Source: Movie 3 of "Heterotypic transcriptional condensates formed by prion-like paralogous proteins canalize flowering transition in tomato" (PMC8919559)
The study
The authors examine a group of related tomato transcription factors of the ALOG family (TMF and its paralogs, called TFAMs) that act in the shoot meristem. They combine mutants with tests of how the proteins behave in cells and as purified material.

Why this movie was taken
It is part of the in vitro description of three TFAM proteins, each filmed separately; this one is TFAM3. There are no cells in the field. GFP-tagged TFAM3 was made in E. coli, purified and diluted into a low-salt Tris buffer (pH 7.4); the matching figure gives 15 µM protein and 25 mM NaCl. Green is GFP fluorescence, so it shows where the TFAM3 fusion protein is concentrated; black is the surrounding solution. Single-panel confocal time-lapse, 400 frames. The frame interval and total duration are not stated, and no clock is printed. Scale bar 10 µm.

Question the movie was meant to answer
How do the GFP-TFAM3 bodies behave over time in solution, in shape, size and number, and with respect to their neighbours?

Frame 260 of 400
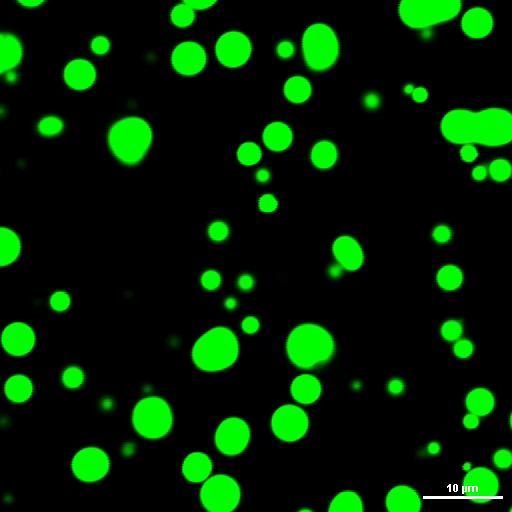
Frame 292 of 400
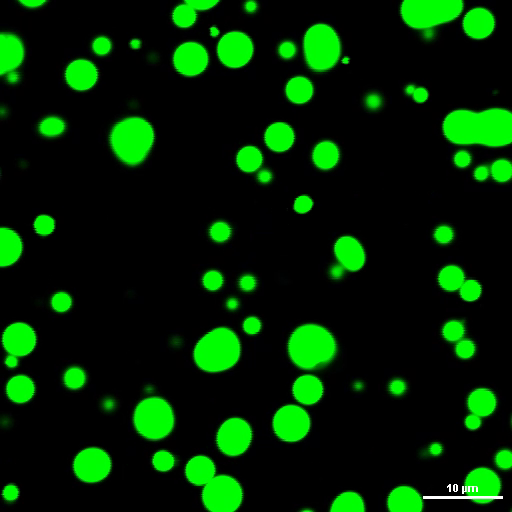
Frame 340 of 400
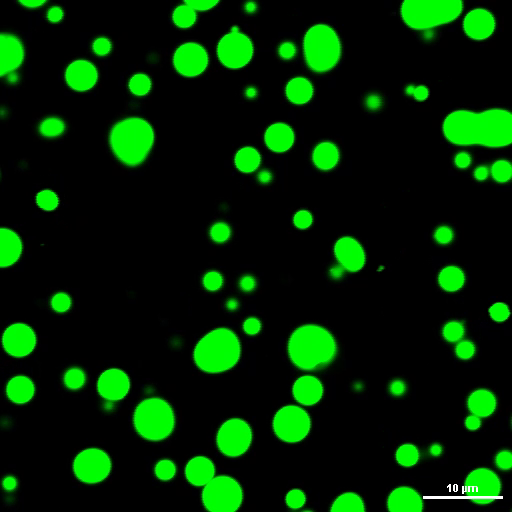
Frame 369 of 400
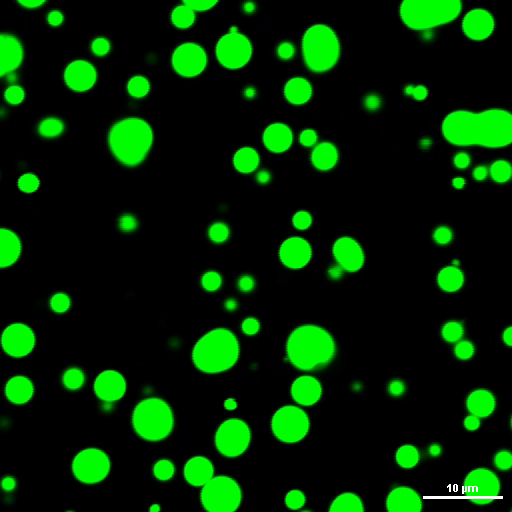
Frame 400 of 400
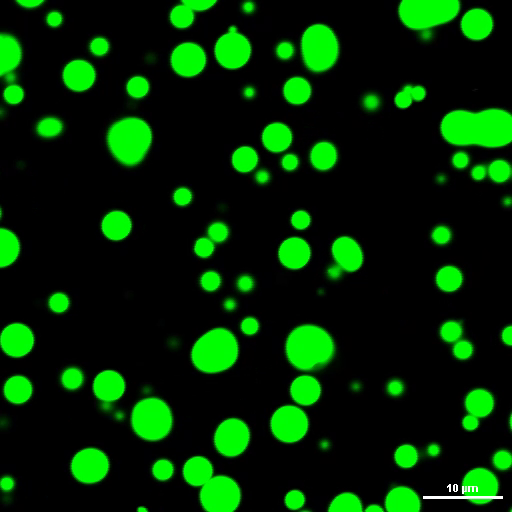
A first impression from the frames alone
A roughly 1 µm droplet sits on a droplet about 4 µm wide for about 90 frames without being absorbed. Seen: the small body is close to the rim by frame 297, forms a distinct bump by frame 308, and is still a distinct bump at frame 400. Established: a small drop has the highest Laplace pressure, and capillary relaxation time scales with size. The earlier notes give decay constants of 85 to 120 frames for the much larger joined bodies. Inference: if this bump were connected to the same fluid, it should have flattened in a few tens of frames. Slow bulk viscosity alone therefore explains it poorly. A barrier at the interface (charge, undrained film, stiff skin) or gelation between the early fusions and this late contact fits better. It is the sharpest single test in the movie of 'slow' against 'blocked'.

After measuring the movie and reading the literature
A tiny protein droplet sticks without merging
A droplet of tomato TFAM3 protein about 1 µm wide docks on one 4.5 µm wide and is still a separate bump about five minutes later, and the one pair that the paper prints as its TFAM3 fusion example also stays two round bodies; whether such pairs truly touch is untested.

What could not be tested comes first: the data are one saturated plane, with no z-stack, no salt series of contacts and no droplets of known age. Neither true contact nor the cause of non-merging can be settled.

Liquid droplets that touch should merge, and a small one should be swallowed fastest because its curvature is highest. Here that is not seen. A body about 1 µm wide drifts in, stops on the rim of a 4.5 µm droplet at frame 295, and is still a bump at frame 400. Half-maximum height and area are unchanged. The bright and faint contours and the summed signal fall by 5-10%, so slow shrinkage or dimming remains possible, but not absorption. As a positive control, 9 of 10 usable elongated bodies in this movie become rounder, with time constants of 43-122 frames; one became longer, and one of the nine rebounded.

The event is not special. Of 7 lasting contacts that I followed, none became one round body; the 4 clear of the frame edge are flat, while 1 of 3 cut by the edge changes and might be slowly rounding. The list was truncated, so it is not a census. One nub persists in Movie 6. TFAM1 and TFAM2 movies cannot test it.

The reader's cause, a barrier or gelation, is partly supported. For gelation, 7 of 9 rounding bodies stop short of round, and 3 of 3 bleached holes in Movie 6 refill little. Against uniform gelation, one pair formed by frame 112 never rounds while older bodies still do, and the holes do refill slowly. Droplets of different age, a surface barrier, pinning to glass, or a hidden gap of 0.1 µm or more remain open.

The more consequential result concerns one printed example. Fig. 4I's TFAM3 'fusion event' matches Movie 3 frames 207, 209, 211 and 213, which implies 3 s per frame. The figure stops at contact. Over the next 187 frames, about 9 min, the two droplets stay round, their centres 0.4 px further apart. The text says that condensates 'rapidly fuse by necking and relaxation'; for this pair the movie shows contact only. Lobed bodies do round, so fusion earlier in the sample is likely; the claim here is limited to the contacts counted.

Sticking without fusing, with low FRAP recovery, is published for AtGRP2, and arrest by ageing in simulation. What is left as new is the TFAM3 case.

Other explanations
(1) No true contact, both resting on glass a fraction of a µm apart: about 25%. For: lone droplets also stop moving on landing, one clipped plane, hidden gaps of 0.1 µm or more allowed. Against: no gap resolved here or in the Fig. 4I pair (fitted overlap 1.4-1.8 px), though blur could produce both. Needs a z-stack; cannot be run. (2) Interfacial barrier (charge at 25 mM NaCl, undrained film, skin) over a fluid interior: about 20%. For: a non-merging pair coexists with rounding bodies. Against: FRAP shows a nearly immobile interior. Needs salt variation; cannot be run. (3) Uniform slow Newtonian flow with full connection: about 8%. For: three of the bump measures and the summed signal fall slightly, and (10,56) may be slowly rounding. Against: size scaling predicts about 10-25 frames for the bump (inference), and half-maximum height changed by under 0.2 px. (4) Repeated frames or display artefact: under 2%. No duplicates, arrival visible. Clipping hides the neck but cannot make a lasting bump.

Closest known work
Nearest: PMC13261584 (passages opened): Arabidopsis AtGRP2 droplets adhered on contact without fusing, about 20% FRAP recovery, called gel-like. Same behaviour; differs in protein, 10% PEG, clusters. PMC8924231 (passages opened): simulations in which ageing outruns coalescence, and small clusters joining matured condensates give aspherical shapes. PMC9156751 (passages opened): Dhh1 condensates with a dynamically arrested fraction and longer fusion times. PMC11788481 and PMC10611757: abstracts only. PMC8919559 is the source. What is left as new: only that TFAM3 contacts, including the paper's own printed example, do not relax within this movie.

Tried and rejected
First tracking script missed its seed and failed, redone in a check. Neck width cannot decide: blur and clipping reproduce it with or without a gap. First FRAP positions in Movie 6 missed the bleached spots, corrected in a check. Chance rate of accidental contact was computed but its output was cut off, so it is not used. Many 'merges' in a check that split within a few frames are passing droplets. My earlier statement that eleven other pairs 'remain distinct' is withdrawn: it was a single-frame count that includes an old dumbbell. The reader's 'sharpest single test' is rejected: the Fig. 4I pair is larger, longer followed and better resolved.

